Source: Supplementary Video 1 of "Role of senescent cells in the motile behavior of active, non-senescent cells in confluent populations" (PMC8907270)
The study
The authors culture MDA-MB-231 human breast cancer cells as a flat layer. Some cells spontaneously become senescent: they stop dividing and spread to a very large area ("fried eggs"). The authors track normal (non-senescent) cells near senescent ones and compare the tracks with a computer model of cell adhesion and crawling.

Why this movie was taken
It is an example of one normal cell and one hugely expanded senescent cell in 2D culture, the simple pair used to study how the two types interact. No treatment, stain or fluorescent marker is described; this is greyscale phase contrast (4x objective, live imaging at about 36 °C), so brightness does not report a specific molecule. Single panel. The paper gives 1 min between images; the printed clock runs from 0 to 790 min over 396 frames, so about 2 min per frame here. Scale bar 50 µm. The large flat cell is the senescent one; normal cells are much smaller.

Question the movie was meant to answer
How does a normal cell move when it is near a senescent cell, and what does the senescent cell do meanwhile?

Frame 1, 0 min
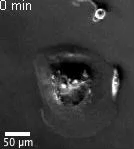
Two MDA-MB-231 cells in opposite states share this dish: a senescent cell that has left the cell cycle but kept growing, and a normal cell still equipped to crawl. The senescent cell has spread to roughly 170 by 185 µm. Its granular, phase-dense centre, probably the nucleus crowded by organelles and vesicles, sits inside a lamella so thin that it barely differs from the bare substrate, giving the "fried egg" form. The normal cell is a compact spindle about 60-70 µm long, bright because it is thick, and it lies along the senescent cell's outer margin, with its long axis roughly parallel to that edge.

MDA-MB-231 cells are mesenchymal and lack classical cadherins [PMC2656544], so strong cadherin junctions between the two are unlikely. They typically crawl by pushing out actin at the front, gripping through integrins and contracting the rear with myosin. The movie asks whether the senescent edge acts as a barrier, a guide or an adhesive surface, and whether the large cell itself responds.

At the start the two appear to be in contact or nearly so, but one frame cannot show adhesion or direction of travel. The senescent margin is not evenly spread: it is smooth and broadly curved below, concave on the flank away from the normal cell, and piled into a thick arched ridge along its top, as if lamella there were folded or under tension. A third, rounded cell with a small bleb-like body lies apart from the pair, with a neighbour's process reaching toward it; it may be dying, loosely attached or preparing to divide.

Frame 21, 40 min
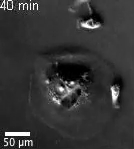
The normal cell crawls along the senescent cell's flank by stretching and then releasing its tail. Over about 34 min its leading tip creeps forward while the rear barely shifts, drawing the spindle out to roughly 80 µm. By 40 min the rear has pulled in by some 30 µm and the cell has shortened to about 45 µm. That slow-then-abrupt rhythm suggests that rear adhesions held until myosin-driven tension, perhaps with adhesion turnover, broke them. It stays at the margin and follows it, consistent with edge guidance, though one step cannot prove it.

The senescent cell is also active: on the flank away from the normal cell, its thin lamella fills a concave stretch of margin, advancing about 20-30 µm, probably by actin-driven protrusion. Its granular core shifts slightly toward that side.

The third cell is probably not dying: it moves nearer the senescent cell, then flattens and extends a thin sideways lamella after about 20 min, as a healthy cell re-attaching would.

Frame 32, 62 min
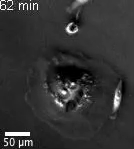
The normal cell stretches again without travelling far: over 22 min it lengthens from about 45 to 80 µm as both ends push out, the one with the small foot going further. Its middle barely moves, so its two ends are probably pulling against each other, with traction not yet resolved in one direction. It stays slim and bends with the senescent flank, which strengthens the case for edge guidance.

The senescent cell remodels its margin locally. Its edge beside the normal cell's far tip extends into a corner that seems to meet that tip, possibly through adhesion, though contact is not proven. The opposite shoulder draws in and becomes folded, as in ruffling or retraction, while the far flank creeps out roughly 10 µm.

The third cell is migrating: it pulls in its trailing side within about 8 min, then moves some 35 µm as a rounded body behind a faint lamella. It remains separate from the senescent edge.

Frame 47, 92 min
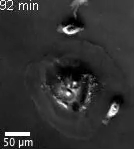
The normal cell settles its tug-of-war: the foot end becomes the front and the opposite end the tail. It stays stretched for about 16 min, the foot even shrinking back, until between 78 and 80 min the tail snaps in by roughly 33 µm and the cell shortens to about 40 µm. Such a fast collapse fits stored contractile tension breaking the rear adhesions. A fresh foot then pushes out, turned inward along the curving senescent flank, so this second stretch-and-release cycle further supports edge guidance.

The senescent cell reverses its earlier withdrawal at the folded shoulder, spreading a smooth lamella some 20-30 µm toward the third cell. The margin the tail left becomes rounded, perhaps because a tether was lost, while the far flank draws in about 10 µm. Its area is thus partly redistributed. The core also turns inside the cell: two bright bodies stay about 24 µm apart while the line joining them swings by some 15°, adding to a turn of about 25° since the start, and granules gather into an arc facing the normal cell. Cytoskeletal forces probably rotate the core as a unit.

The third cell barely travels but extends lamellae from opposite ends, roughly parallel to the approaching senescent edge. The gap narrows to about 10-15 µm, mostly through senescent spreading, with no clear contact yet.

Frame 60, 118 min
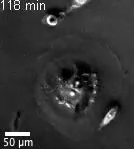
The senescent cell now shifts as a whole instead of only reshaping its rim. Its far flank withdraws about 20 µm, mostly between 104 and 110 min, while the opposite upper shoulder spreads about 15 µm. The core moves roughly 6-8 µm the same way, reversing its earlier drift. Rear release with frontal protrusion suggests weak, slow crawling, probably with actomyosin tension pulling the core along.

The normal cell advances more smoothly: its leading tip gains about 15-20 µm and its rear follows by about 10 µm, with no abrupt tail collapse. The foot narrows into a pointed tip, and the spindle still follows the senescent margin.

The third cell comes within about 10 µm of the advancing senescent edge by 106 min, then turns away before any clear contact. It keeps a small leading lamella, rounds up between 104 and 110 min as its opposite end pulls in, and ends with roughly 25 µm between the two. The fourth cell's thick process, which has pointed at it since the start, still reaches close to it on the other side; that process may be a protrusion or an adhesive tether, so the turn could be a pull from the neighbour, and avoidance of the senescent cell is not established.

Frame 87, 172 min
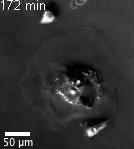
The senescent cell gives up ground beside the normal cell and spreads elsewhere. As the normal cell's tip reaches its lower margin at about 144 min, the lamella there still bulges outward. By 164 min it has drawn back into a concave, thickened fold, for a final withdrawal of roughly 40-50 µm. This order fits contact-triggered retraction or local loss of adhesion, but the far flank was already spreading and gains about 30 µm, so tension redistributed across the cell could also explain it. The core barely moves and the far flank reverses its earlier withdrawal, which weakens my reading of sustained crawling.

The normal cell shortens to about 40 µm by 136 min, then re-extends, travelling about 35 µm overall. It turns around the senescent margin into space formerly covered by lamella, strengthening the case for edge guidance while showing that the edge is itself moving.

The third cell loses its strand by 128 min and forms a pointed foot with little net travel. The strand withdraws toward the fourth cell, favouring that neighbour's protrusion or tail.

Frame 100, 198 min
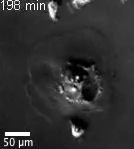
The normal cell changes how it moves. Its stretched tail pulls in between 176 and 180 min, probably by contractile release, but this time the cell stays rounded, about 20-25 µm across. It still travels roughly 25 µm along the senescent cell's lower side by 194 min, behind a faint lamella. Continued travel argues against simple detachment or mitotic rounding. By 198 min it pushes a short point toward the senescent cell, so its axis no longer parallels the edge. It still skirts the large cell, but edge guidance does not fix its orientation; contact is unproven.

The senescent cell's concave fold flattens and fades, leaving a diffuse thickened zone below the core, so the retracted lamella has not clearly re-spread. Its far flank holds until 190 min, then withdraws about 15 µm by 194 min, suggesting sudden adhesion failure under tension. The core drifts some 6-8 µm away from the normal cell, perhaps pulled by redistributed contractile forces.

The third cell elongates and moves farther off.

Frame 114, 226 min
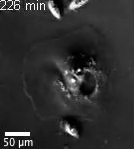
The senescent cell re-spreads its lamella towards the normal cell while its core moves the opposite way. The lower margin gains about 15 µm, mostly by 212 min, then persists as a thin edge meeting both sides of the normal cell's near end. Contact is likely, though the phase halo hides the interface. If so, the earlier withdrawal was not lasting contact-induced repulsion. The far flank also recovers about 10 µm, and straighter stretches of margin now join distinct corners, as when contractile tension is held between adhesions. The core drifts steadily by some 15-18 µm, trailing a ridge and loosening its ring of granules. Internal actomyosin pulling probably moves it, because the margin does not retreat with it.

The normal cell repolarises. It hardly travels at first, then draws out to about 45 µm and by 222 min carries a small lamella at the end nearest the senescent margin. It lies oblique to that edge and advances only 10-15 µm, still rounding the large cell. Its renewed spreading further argues against mitotic rounding.

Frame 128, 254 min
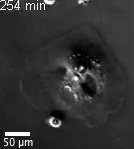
The normal cell goes through another stretch-and-release cycle. It stays about 45-50 µm long until 240 min, with a faint lamella on the side it then moves toward. Between 240 and 244 min its tail pulls in and it rounds to about 25 µm, probably because contractility overcame its rear adhesions. It then glides about 25 µm further in 10 min, still rounding the senescent cell in the same direction. This repeat of rounded travel suggests a weakly adherent crawling state, not mitosis.

The senescent cell spreads mainly on the side the normal cell is leaving. It pushes out a lobe by about 15 µm, mostly by 236 min, and the adjoining flank advances another 10-15 µm. The opposite lower corner, ahead of the normal cell, draws in roughly 20 µm and rounds off, perhaps through lost adhesion. Granules on that side move 10-15 µm inward, compacting the core toward the spreading flank. Protrusion now matches the core's earlier drift, reviving the possibility of weak polarised crawling, though any signal from the normal cell remains unproven.

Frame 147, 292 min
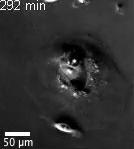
The normal cell reverses its polarity and starts back along the stretch of senescent margin it came from. It stays nearly in place until 266 min, pushing out a pointed process on its former rear side. Its old leading end then shortens, and the body shifts about 15-20 µm by 280 min. It later flattens into a roughly 55 µm spindle with a small lamella at the new front, aligned with the edge again. This revises the one-way circling I described: the margin probably guides the cell's axis without fixing its direction. A thin strand trails from the new rear, perhaps a retraction fibre or part of the senescent edge.

The senescent cell fills the notch beside its recent lobe and smooths that side within about 12 min, giving the returning cell a continuous border. After 272 min its upper margin withdraws some 15-20 µm into curved folds. The upper core drifts about 20 µm away from the spreading side while its lower granules barely move, suggesting internal contractile rearrangement and weakening the case for polarised crawling.

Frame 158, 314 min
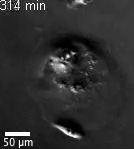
The senescent cell rearranges its interior much faster than it travels. Its phase-bright central body, perhaps the nucleus with crowded organelles, moves about 20 µm toward the flank opposite the normal cell's new front, while granules on the far side shift only 5-10 µm. The deep cleft between them largely disappears between 296 and 300 min and a flatter granular zone opens, so a compressed fold has probably relaxed; part of that contrast is phase shading from a thickness step. The flank behind the moving body draws in roughly 10-15 µm, and a ridge appears ahead of it. Rear contraction may therefore be pushing or pulling the core, but no clear matching advance of the leading margin shows crawling.

The normal cell pauses its return. It lengthens from about 55 to 65 µm and thins while its front lamella narrows, with little net travel, as when both ends hold under tension. The strand at its rear now runs continuously into the senescent margin, favouring a piece of that edge over a retraction fibre, and suggesting contact.

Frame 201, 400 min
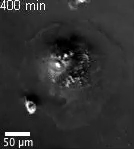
The normal cell ends its brief return and goes back to rounding the senescent cell in its original direction. Until 328 min it holds as a spindle while its tip thins along the strand of senescent margin. By 342 min the opposite end has pulled in, making the strand side the front rather than the rear I had called it. The cell becomes about 20-25 µm across, travels roughly 50 µm by 356 min, slows, then advances another 20 µm after 386 min behind a pointed process. Continued travel without division favours low-adhesion crawling over mitosis.

The senescent cell spreads again. Lamella refills the folded upper margin from 328 min, and the flank ahead of the normal cell first narrows, then spreads some 30-40 µm between 372 and 386 min. Its phase-bright body stays put after 328 min, while granules draw in about 15 µm around it. This compact core inside a widening lamella suggests inward contractile flow balanced by edge protrusion, so the cell re-spreads rather than crawls.

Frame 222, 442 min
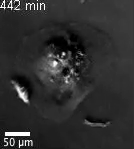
The normal cell keeps rounding the senescent cell in its original direction, but switches back from compact crawling to an anchored spindle. By 414 min its pointed front process has extended and the cell measures about 55 µm. The whole spindle then shifts forward, giving roughly 35 µm of net travel, and nearly stalls after 428 min. With no fast tail release, both ends are probably gripping the substrate. Its axis again parallels the senescent flank, supporting guidance of orientation.

The senescent cell loses much of its recent spread on the opposite lower flank. That margin is already straightening by 408 min and ends as a thickened, taut edge, some 30-40 µm inward in places, as expected when actomyosin tension pulls lamella between remaining adhesions. Its upper shoulder on the normal cell's side creeps outward about 10 µm, and the bright body shifts some 5-6 µm that way. Round, phase-dark patches open among the granules, perhaps vacuoles or thinned cytoplasm. The retraction predates the arrival of the curved fibre, which drifts too fast to be a crawling cell.

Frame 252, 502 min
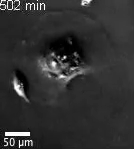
The senescent cell shifts its spread area away from one flank: the upper lamella advances about 25 µm while the opposite lower margin collapses. That lower edge stays straight as it moves inward until 472 min, then bows into a deep notch from 482 min and ends some 40-50 µm back, against the granular core, with a taut strand still reaching to one corner. A concave edge between held corners fits actomyosin tension between surviving adhesions. The retraction continues after the fibre has gone, so contact with it is not needed. Protrusion opposite retraction again resembles weak crawling, yet the bright body barely moves while nearby granules compact.

That body now sits in an oval outline about 25 µm across, perhaps the nucleus with a prominent nucleolus. The round dark patches flatten into slits, favouring thinned or folded cytoplasm over vacuoles.

The normal cell almost stops. In an hour its thick body creeps only about 10 µm along the flank and its front tip less than that, while the rear tip stays anchored and thins into a tail; it is about 65 µm long, with no release yet. A small foot pushes sideways from its front near 458 min, away from the senescent edge, and is withdrawn by about 474 min, so an attempt to leave the margin probably failed to gain grip.

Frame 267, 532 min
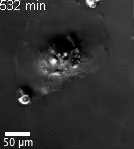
The senescent cell releases the tension that had shaped its notch. Its lower lobe thickens by 518 min, then between 520 and 522 min its free corner snaps back some 30-35 µm and heaps into a thickened patch, while the lobe's lower edge draws in by only about 5-10 µm. The strand to the opposite corner slackens and fades over the next few minutes. As both corners give way, the concave margin straightens, which supports the earlier reading of an edge pulled between surviving adhesions. By 532 min the stiff ridge below the core has softened into a thin granular lamella, creeping outward about 7-10 µm in places, as if protrusion resumes once the load is lost. The bright body moves only about 5 µm.

The normal cell reverses. The tapered end, which I had called its tail, probes forward about 5 µm and forks into a small foot by 528 min. The opposite end then lets go, and within about 4 min the 60-65 µm spindle collapses into a body about 25 µm across near that foot. Rapid contractile release fits best, though mitotic rounding cannot yet be excluded. The reversal follows the nearby senescent retraction, but a causal link is only a guess.

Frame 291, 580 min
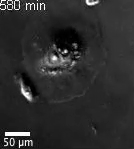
The senescent cell rebuilds its collapsed underside within about 50 min. The lower margin is still nearly straight at 548 min, then bows outward and advances fastest from about 556 to 572 min, ending some 35-40 µm beyond its 532 min position. The new lamella is smooth and almost granule-free, with a thin bright rim, consistent with broad actin-driven protrusion now that the tension has dropped. Meanwhile the far-side corner rounds off and the flank beside the normal cell draws in roughly 10 µm, so the outline turns nearly circular. The core drifts about 7 µm away from the advancing edge, again favouring re-spreading over crawling.

The normal cell re-spreads without dividing, so the earlier rounding was probably contractile release. It puts a foot toward the growing senescent margin by 548 min, then extends its opposite end, becoming a spindle about 60 µm long. Its body shifts some 15 µm back along the flank, so the reversal I reported did not become sustained travel; its axis again roughly follows the edge.

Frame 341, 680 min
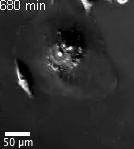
The senescent cell pushes out a broad lamella from the flank opposite the normal cell. From about 614 min this lower flank advances, ending 40-45 µm further out as a blunt corner. The upper flank by the normal cell's front first draws in by 596 min, then spreads some 15 µm beyond its starting position. Part of the underside retracts 10-15 µm, and the shoulder between the new corner and the neighbour's process pulls straight, consistent with actomyosin tension between adhesions. A neighbour's pointed process reaches that shoulder around 646 min, then shortens; lasting attachment is unproven. The core moves in two steps: about 5 µm away from the underside by 600 min, then, after holding until about 640 min, some 7-8 µm away from the normal cell as its granules compact. That second step roughly follows the flank already protruding, so weak crawling is again possible.

The normal cell resumes its original direction. Its front extends 30-35 µm along the spreading margin, while its rear advances only about 8 µm. It reaches 80-90 µm by 630 min, its longest yet, then stalls, probably anchored at both ends, with no tail release.

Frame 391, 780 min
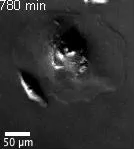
The normal cell reverses again without a sudden tail collapse. Its former rear puts out a small foot by 696 min and becomes the front, advancing about 35 µm toward the senescent cell's underside while the other end follows by some 25 µm. It stays 80-90 µm long, broadens and tilts to follow the curved margin. Adhesions are probably turning over gradually at both ends, so the resumed travel I reported was temporary; the edge again seems to guide the axis but not the direction.

The senescent cell spreads its upper far flank by some 35-40 µm, fastest before about 714 min. Its underside draws in roughly 15 µm into a taut arc by 730 min, reaching close to the normal cell's new front, though attachment is unproven. A thin, uneven lamella then spreads below the remaining ridge, while the blunt corner retracts. The core shifts little, favouring tension-protrusion cycles over crawling. The bright body stretches from round to elongated, weakening the nucleolus interpretation.

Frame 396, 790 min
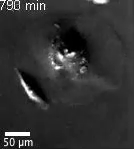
The normal cell stretches from both ends without its body travelling. Its foot beneath the senescent cell broadens into a small lamella and gains about 5 µm, and after 786 min the opposite end extends a thin point by some 8 µm. The spindle narrows to roughly 100 µm, its longest yet, so protrusion at both ends probably works against a firmly held cell body. With no tail release, the recent reversal pauses and its next direction is unresolved.

The senescent cell fills the notch beside that foot within about 4 min, spreading its lamella some 10-15 µm and smoothing a wavy margin, which then thins and fades. It spreads toward the normal cell rather than withdrawing, which argues against consistent repulsion; contact remains unproven. Its upper far margin draws in slightly while the core stays put.

At the end, the pair still shows a normal cell aligned with a margin that is itself moving: orientation looks guided, but direction is not.

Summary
A normal MDA-MB-231 cell skirts the margin of a huge senescent cell, and both keep remodelling. The normal cell starts on one flank (0 min), rounds the underside (172, 292 min) and reaches the opposite flank by about 442 min, covering nearly 40% of the perimeter; it gets little further in the remaining 350 min. It stretches into a spindle, then releases its tail, sometimes within about 2 min (78-80 min), probably when myosin tension breaks rear adhesions. At times it travels as a compact body (176-194, 342-356 min). It reverses several times (about 280, 342, 532, 600, 700 min) and ends stretched to 100 µm. No division is seen.

The senescent cell alternates broad lamellar spreading with retraction into taut arcs, as at 482-522 min, then rebuilds the lost lamella by 580 min. This fits contractile tension between adhesions, followed by renewed actin protrusion. Comparing distant frames revises my earlier preference for re-spreading alone: the core ends about 57 µm, and the upper and lower margins roughly 65 µm, from where they began, so slow net translocation is likely.

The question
The movie answers partly. The normal cell stays close to the senescent margin for 13 h, mostly parallel to it (0, 292, 790 min), but does not circle steadily: it pauses, reverses and sometimes lies oblique (about 198-226 min). The edge seems to guide orientation more than direction. I saw no clear crossing onto the thin lamella, which suggests a barrier, adhesive border or both. The authors' simulation of one active cell beside a passive large one also goes back and forth along the border, so pauses and reversals need no signal from the large cell.

Meanwhile the senescent cell is not passive. It withdraws beside the normal cell by 172 min, re-spreads toward it by 226 and 790 min, and shifts overall by about 30% of its diameter, against at most 14% for the passive model cell. Consistent attraction or repulsion is not supported. One pair without a control, and with contact unresolved, cannot establish causation.

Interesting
1. The senescent core moves about 57 µm (compare 0 and 790 min), roughly 4 µm/h, with the margins following. It may crawl weakly by unequal protrusion and retraction. Confidence is fairly high after 226 min, when it moves about 44 µm while the texture of the bare dish stays within about 2 µm; between 276 and 324 min it also moves about 33 µm while the normal cell shifts some 12 µm the other way, which stage drift cannot produce. Earlier drift is unresolved, and part of that texture could belong to the optics. Test with substrate beads, LifeAct and traction microscopy, with and without neighbours.

2. The normal cell switches between an anchored spindle and a compact crawler. Falling adhesion or rising contractility could drive this. I am fairly confident of the shapes, not the mechanism; image paxillin and myosin, then inhibit ROCK or vary fibronectin, with isolated cells as controls.

3. The senescent core rotates. Two bright bodies stay about 22-28 µm apart while the line joining them turns some 45-50° anticlockwise by 144 min, holds to about 314 min, then returns in steps to slightly past its start by 790 min. Concentric actomyosin drives one-way clockwise nuclear rotation in isolated Caco-2 carcinoma cells [PMC12387757]; a turn that reverses here suggests changing tension instead. Confidence is good for the rotation, since both bodies can be followed throughout, but low for what they are; test with Hoechst, lamin and lysosome labels, then nocodazole or blebbistatin.

